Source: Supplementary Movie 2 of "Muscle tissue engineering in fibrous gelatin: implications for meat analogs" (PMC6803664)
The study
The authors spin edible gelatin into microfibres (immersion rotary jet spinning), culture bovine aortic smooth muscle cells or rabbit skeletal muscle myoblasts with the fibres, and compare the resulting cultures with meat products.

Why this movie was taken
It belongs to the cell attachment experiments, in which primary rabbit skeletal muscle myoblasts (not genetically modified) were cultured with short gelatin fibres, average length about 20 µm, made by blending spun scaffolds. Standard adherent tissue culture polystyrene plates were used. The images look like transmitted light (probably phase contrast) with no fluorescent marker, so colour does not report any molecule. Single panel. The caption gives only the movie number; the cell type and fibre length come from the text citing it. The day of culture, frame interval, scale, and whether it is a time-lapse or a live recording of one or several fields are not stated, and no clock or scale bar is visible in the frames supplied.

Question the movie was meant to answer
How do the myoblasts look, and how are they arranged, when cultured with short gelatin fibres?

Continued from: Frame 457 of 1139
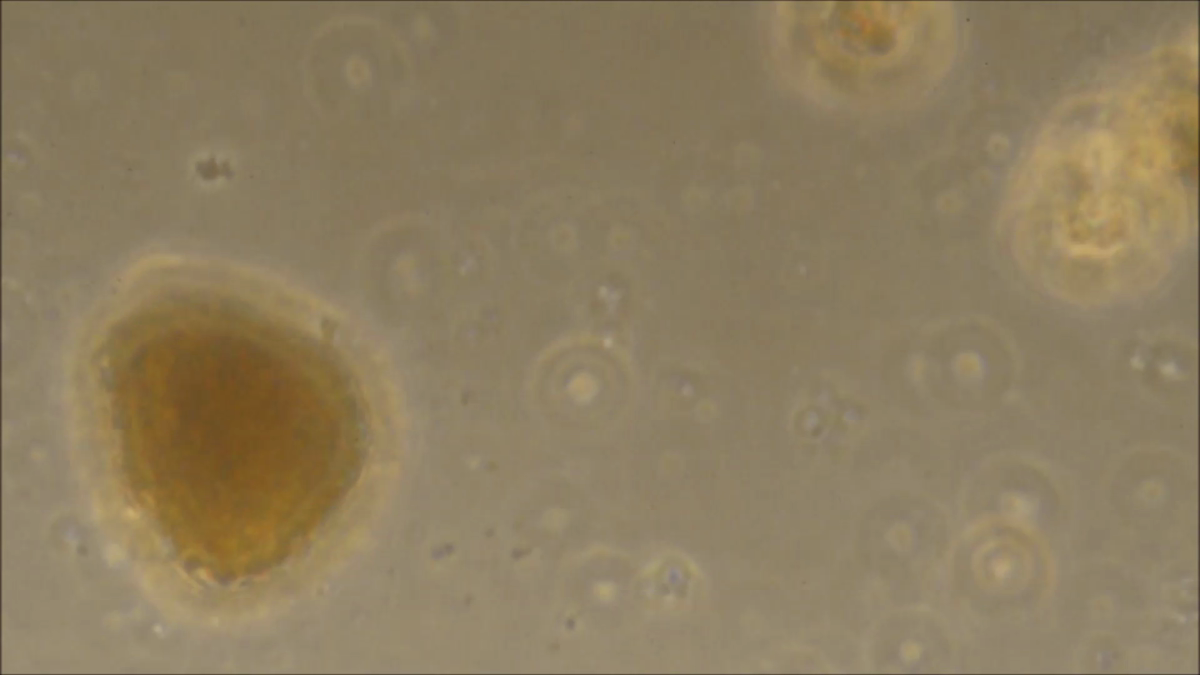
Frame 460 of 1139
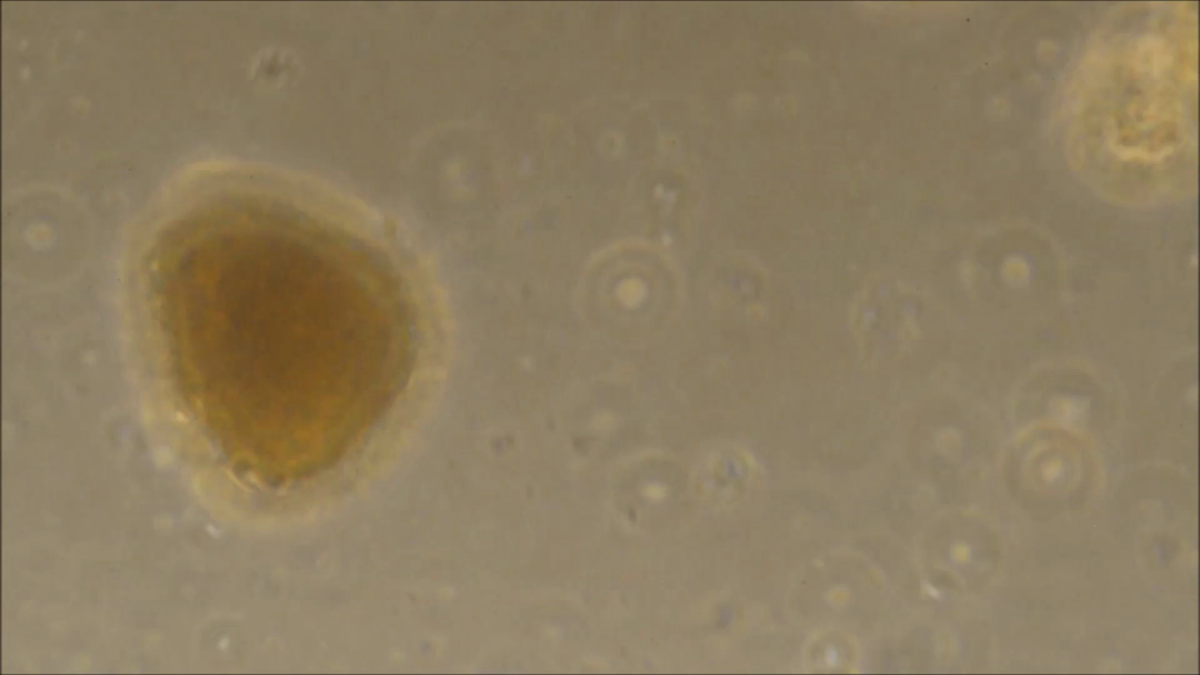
The myoblast aggregates and the haloed small bodies, probably rounded single cells, again hold their arrangement against a slow flow of medium. As the survey shifts across the same field, the large aggregate, one of the two touching aggregates and the haloed bodies travel together almost exactly. The specks and granular clumps travel slightly farther, all with the same small extra drift. The large aggregate also starts and stops with the plate and shows no obvious sway. Since it is the same body that swayed before the interruption, its steadiness more likely reflects gentler flow and the short interval than better anchorage, and gravity and integrin adhesion still cannot be told apart.

A dark speck at the aggregate's margin drifts with the loose material, so it is probably passing above or below rather than being part of the aggregate or captured by it. Some clumps blur while drifting, through a change in depth, tumbling or a small refocus. The aggregate's outline is unchanged, so no contraction, cell loss or fusion is visible.

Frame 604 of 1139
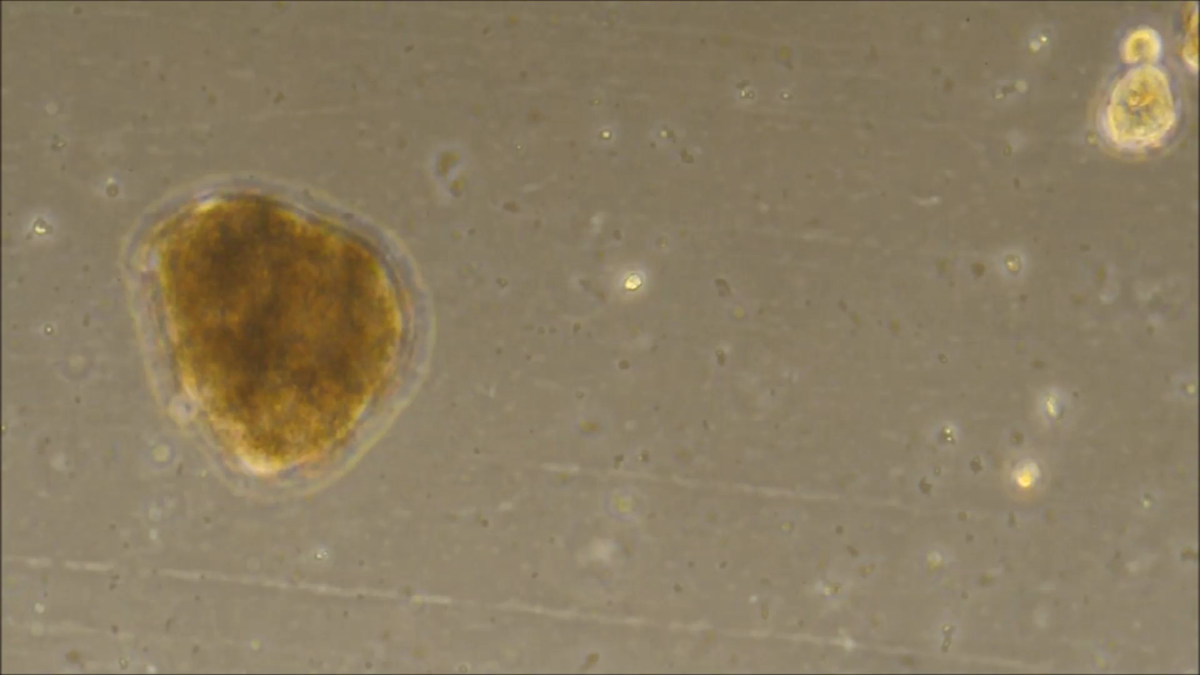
The myoblast aggregate itself did not visibly reorganise. The focus swept through the culture, apparently down to the plate, so its sharpening and apparent narrowing are not contraction. The aggregate's widest margin sharpened first, then blurred as the haloed bodies shrank to compact, bright points, confirming that those bodies lie lower, probably on the plastic. The aggregate is therefore a thick, rounded body whose sides probably overhang a smaller contact area. Cell–cell adhesion and cortical tension would favour that shape over spreading, although a gelatin core could also set it. The mottled interior is too dense to resolve one.

One small, bright body came into focus with the aggregate's lower margin and stayed there, so it is probably an attached rounded cell.

No flattened or spindle-shaped cells appear near the plate plane, which makes it less likely that earlier defocus concealed them. The long, straight, near-parallel lines there are probably scratches in the plastic; they look far longer than the short fibres and carry no obvious cells.

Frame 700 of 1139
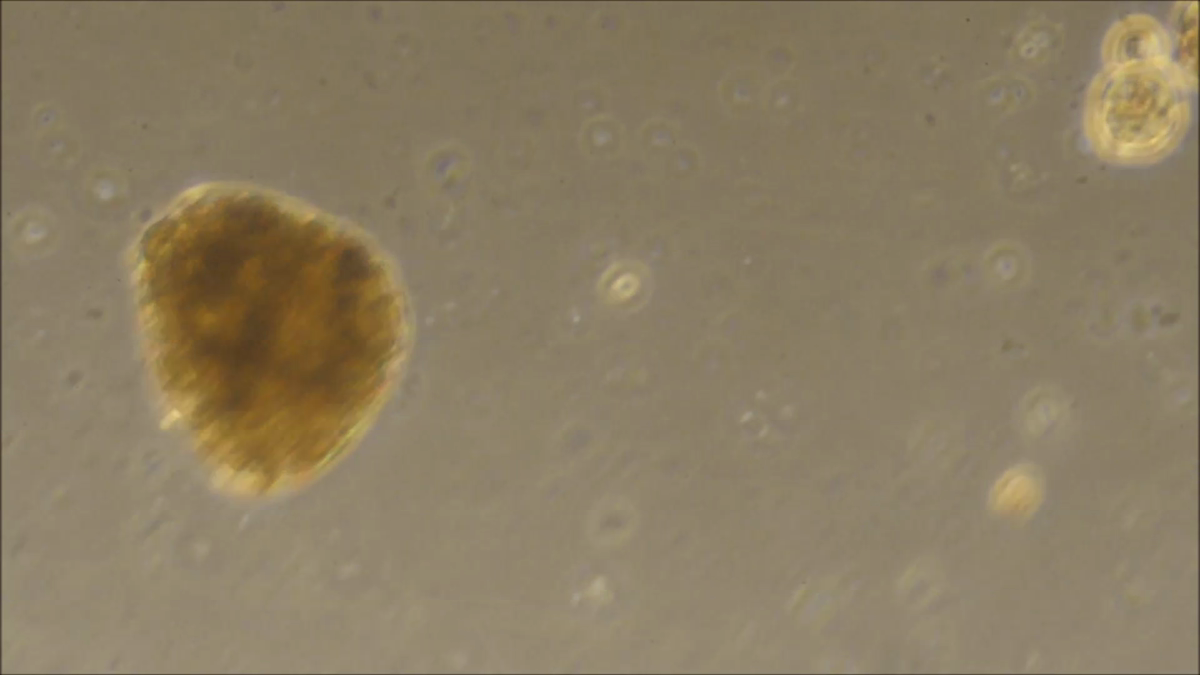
The myoblast aggregate keeps its compact form and its place beside the single cells. For most of this interval the focus rests near the plate, and no cell crawls out of the aggregate, spreads or joins it, although the viewing is too brief to expect much. The focus then rises, so the apparent widening is not swelling. The pale band around the mass collapses onto its margin, which makes it an out-of-focus image of the overhanging flank rather than a skirt of spread cells or a gelatin coat, and supports the rounded shape inferred earlier.

The small body at the lower margin sharpens only after the plate's scratches blur. It therefore probably clings to the aggregate's flank, above the plastic, through cell–cell or cell–gelatin bonds. The aggregate's surface briefly resolves into fine granules, which could be small rounded cells, debris or broken gelatin, but no distinct fibre. The haloed bodies blur in place, consistent with cells resting on the plate. The final streaking is probably movement blur or defocus, not cell alignment.

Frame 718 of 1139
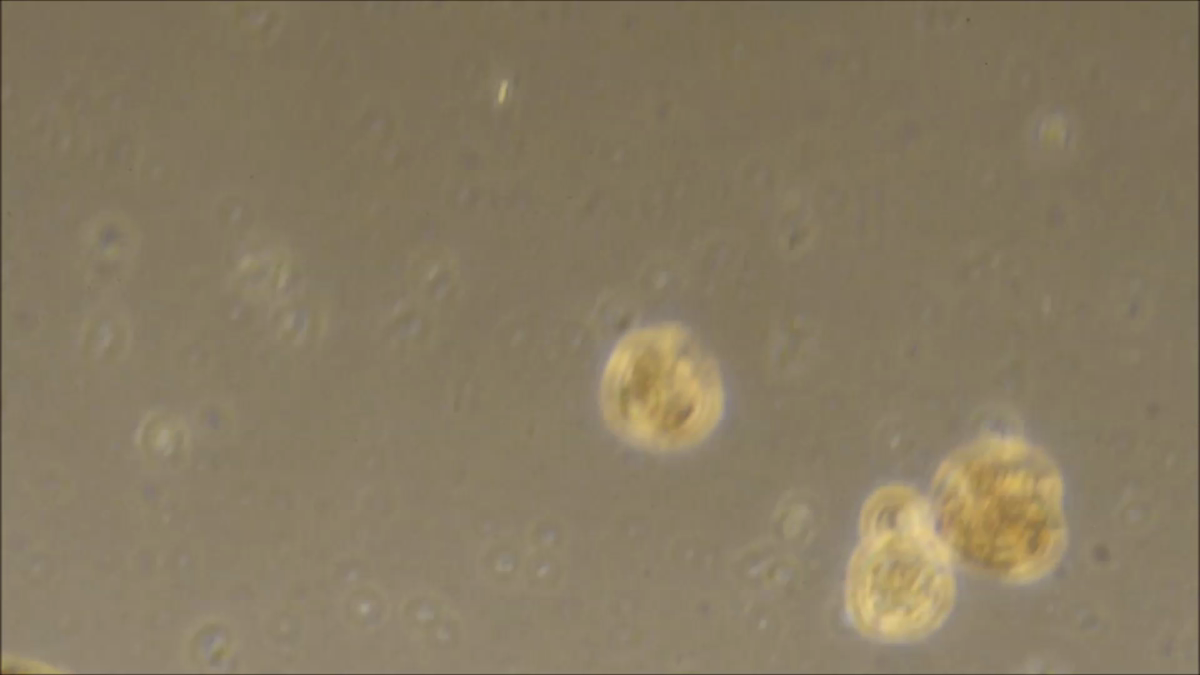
The myoblast clusters keep separate identities even where they touch. As the survey leaves the large aggregate, the contact group seen earlier proves to have three parts: a two-lobed, pear-shaped body against a denser, rounder one. Their necks and spacing hold through the quick move, so cadherin contacts could be joining them, though bodies lying side by side, or blur, could look the same. In other spheroid cultures, rounding into one mass takes hours, so the lack of merging here is expected.

These bodies and a lone rounded cluster have mottled interiors inside smooth, pale rims, without the knobbly cell bulges of the first field. The rims could be a compact surface layer of cells, swollen or blebbing cells, gelatin, or partly optical fringes.

A short, bright rod lies along the direction of travel and shortens as the move slows, so it is probably a bright point smeared by movement rather than a gelatin fibre; no cell visibly touches it. No spindle-shaped cells are evident, though the focus favours the thicker clusters over the plate.

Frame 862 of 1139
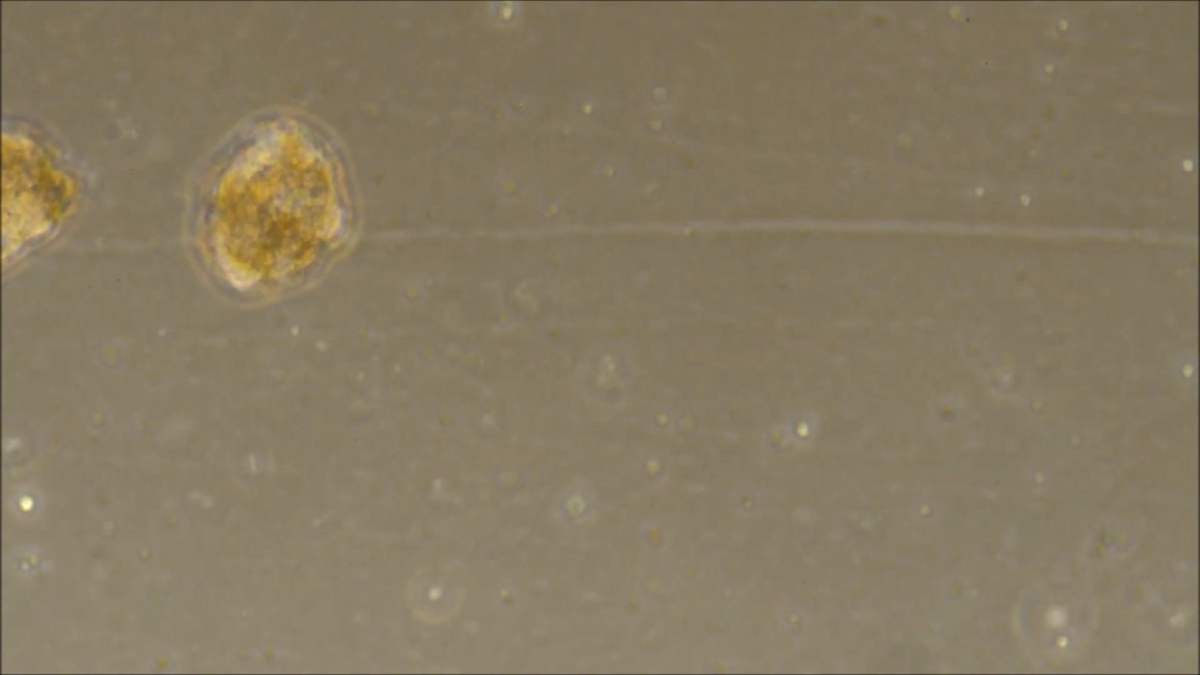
The myoblast clusters show no merging, and the sharper focus loosens the case for adhesion between them. The small lobe of the pear-shaped body and its dense neighbour are separated by a narrow gap, so at least part of the contact reported earlier came from blur; only the pear's own two lobes clearly join. The denser body is packed with cell-sized granules, probably tightly bundled cells. Small specks shift slightly against the clusters, so loose material is still being carried by the medium while the clusters stay put.

The survey then reached two large aggregates that, with nearby single bodies, keep their spacing. As the focus descends, dark specks fade while the haloed bodies shrink to bright points, so the specks probably float above cells resting on the plate. Both aggregates lie along a long, gently curved line, sharpest near the plate. It is probably a scratch, though an unblended gelatin fibre gripped through integrins remains possible. No spindle-shaped cells are evident.

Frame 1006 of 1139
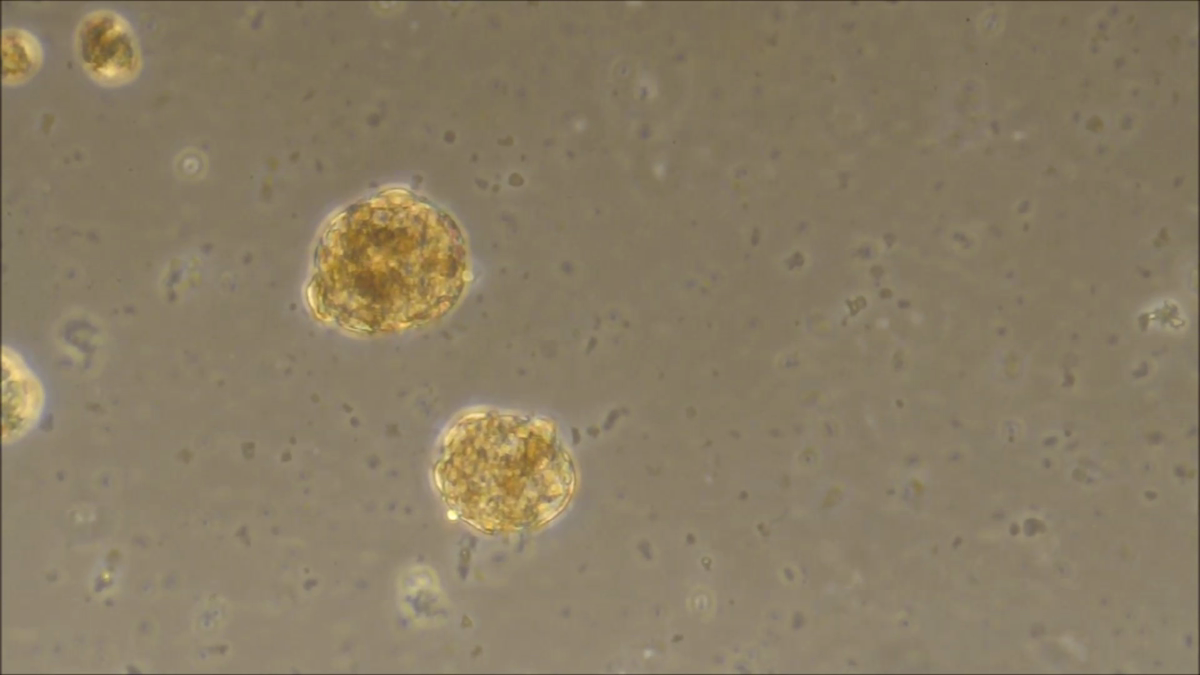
The myoblasts at the surface of these aggregates seem to form a tightly fitted outer layer. In two newly reached aggregates, the focus rises from near the plate to their widest level, and the margin resolves into separate curved, lens-shaped bodies around an interior packed with cell-sized grains. They are probably cells held together by cadherins and flattened by cortical tension. This favours cells over a gelatin coat or optical fringes as the source of pale rims, at least here. No fibre is resolved inside, so a gelatin core remains unproven.

The lower aggregate rocks by about a tenth of its width against haloed bodies near the plate, back and forth with loose debris and dying away over about 33 frames a cycle, while the upper one barely moves. Sloshing medium is the likely cause, so the lower aggregate is the more weakly held. The small bright body on its margin goes with it and is probably a rounded cell bound to the flank. A pale loose body drifts up to the upper aggregate and is lost from focus there; a blurred glow on the opposite side soon afterwards may be the same body carried past, so no capture is shown.

In the previous field, the curved line faded as the aggregate's widest level sharpened, so it lies lower, which favours a scratch. No merging or spindle-shaped cells are visible.

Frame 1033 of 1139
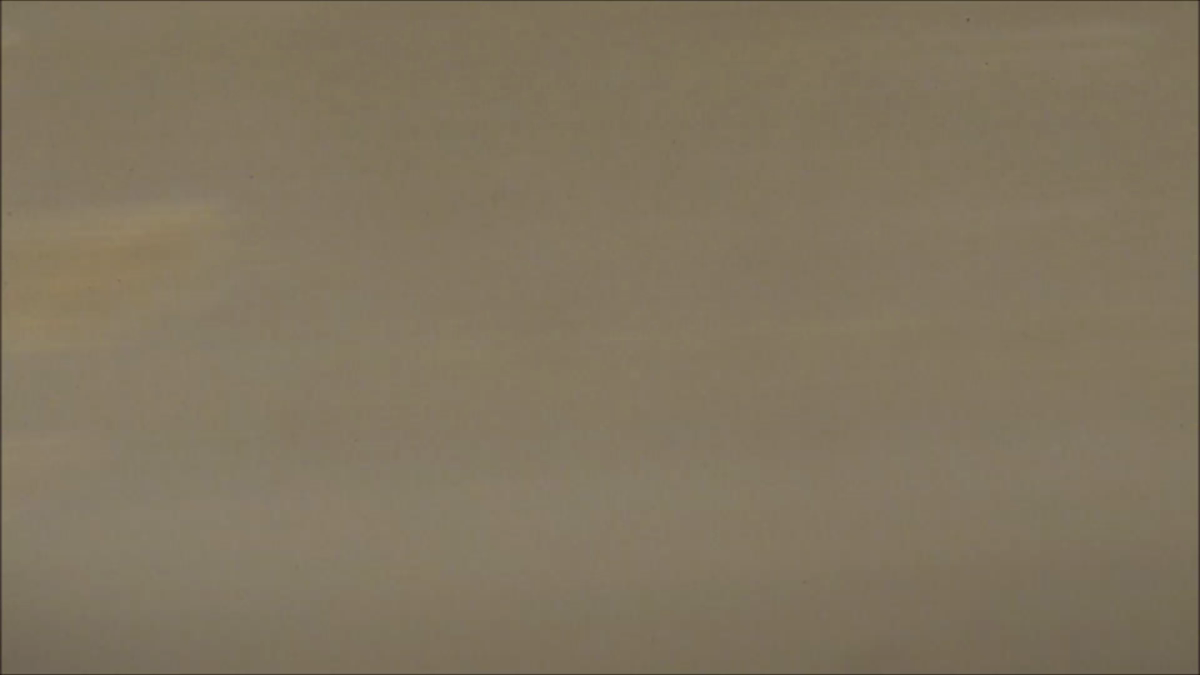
The myoblast aggregates did not visibly reorganise. For most of this interval the two bundles, with their tightly fitted outer cells and grainy interiors, keep their outlines and their spacing from each other, and the small bright body stays on the flank of the lower one. No cell leaves, spreads or joins, and no fibre emerges at a margin. A few moments of live viewing are too short to expect more.

The steadiness is no test of anchorage, because most specks of loose material have also stopped swinging. The lower aggregate rocked while the medium moved and rests now that the flow has died away, so it can still be weakly held, and resting by weight cannot be told from integrin adhesion.

The survey then sweeps quickly away. The elongated pale streak in the last frame is probably an aggregate smeared by that movement, not a myotube or an aligned sheet, and the apparently empty field says nothing about cell loss.

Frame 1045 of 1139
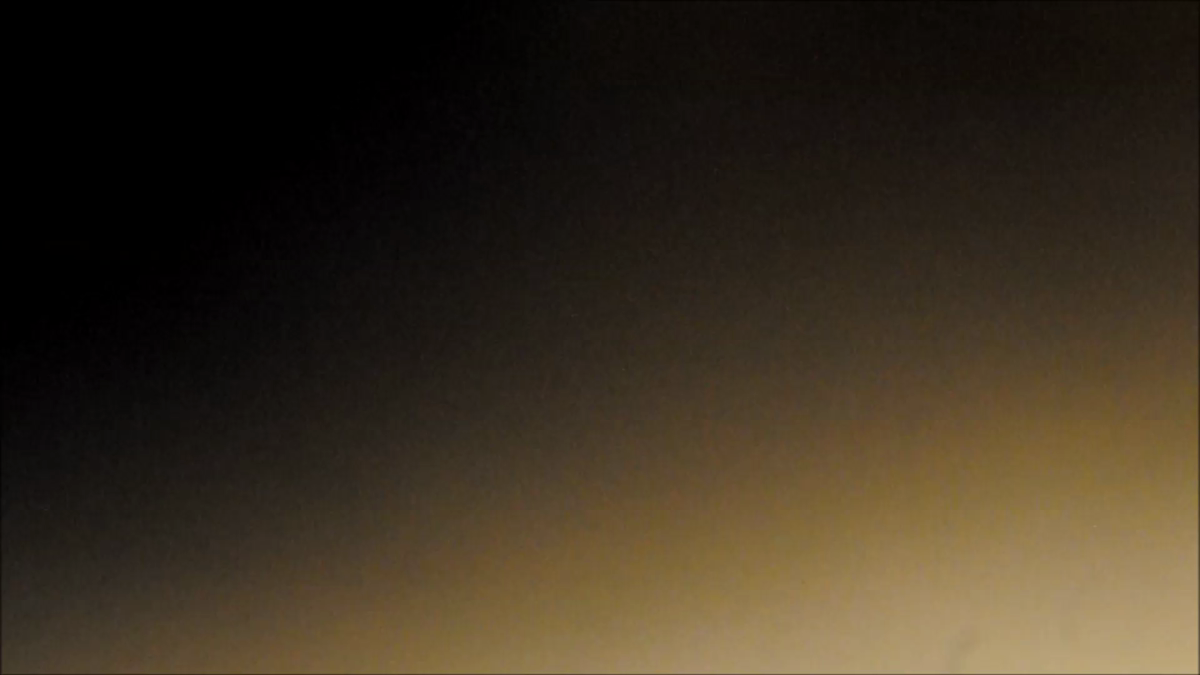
The myoblasts cannot be followed here: the view goes fully black within two frames of the fast sweep, and only part of the light has returned, along a slanting, blurred boundary. Cells and gelatin cannot disappear or block light this quickly and completely, so this is not detachment, death or fibre breakdown. A faint dark smudge in the lit part is too blurred to call a cell, aggregate or fibre.

The first blackout ended on the same bodies at about twice the size, so another objective change is the likelier guess here. Light returning from one side would fit a lens swinging into the light path, but a change of well remains possible. Until the cells are recognised again, differences in size, clustering or spreading should not be read as development over time. The jolt may also stir the medium, so any early swaying would test how firmly aggregates are held rather than show motility.

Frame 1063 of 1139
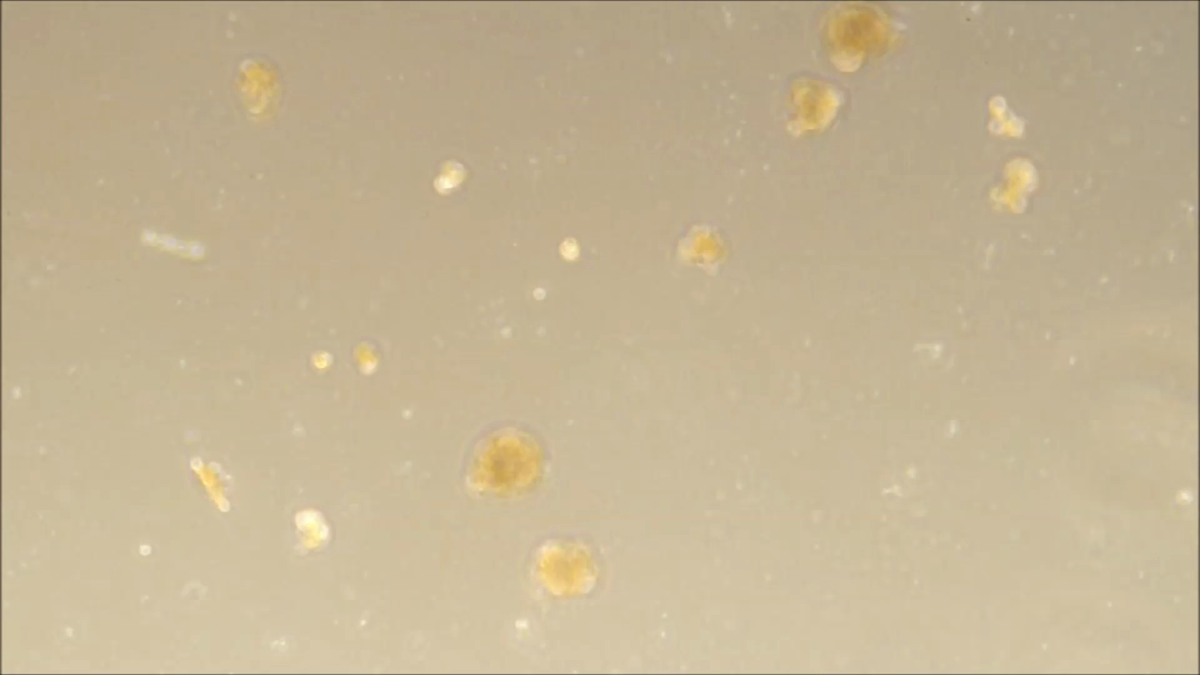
Myoblasts here range from single rounded cells, through pairs and lobed chains, to compact clusters a few cells across. Cadherin adhesion between cells that meet, then tightening by actomyosin tension, could produce such a range, but one moment cannot establish the sequence, and a two-lobed pair could also be a dividing cell. Two of the larger clusters have the same shape and layout as the pair seen before the blackout, at about half the size. This is therefore the same culture through a lower magnification, and the clusters have not shrunk or broken up.

A pale rod about three single-cell widths long, probably a short gelatin fibre, lies bare. A slender body nearby carries rounded bumps along its length and may be a fibre with myoblasts bound through integrins, the most suggestive cell–fibre association so far; a chain of cells or a spindle-shaped cell could look similar.

All of these bodies stop with the plate, and no sway is visible, which fits settled cells, though the view is too brief to judge grip. No clearly flattened cells are evident.

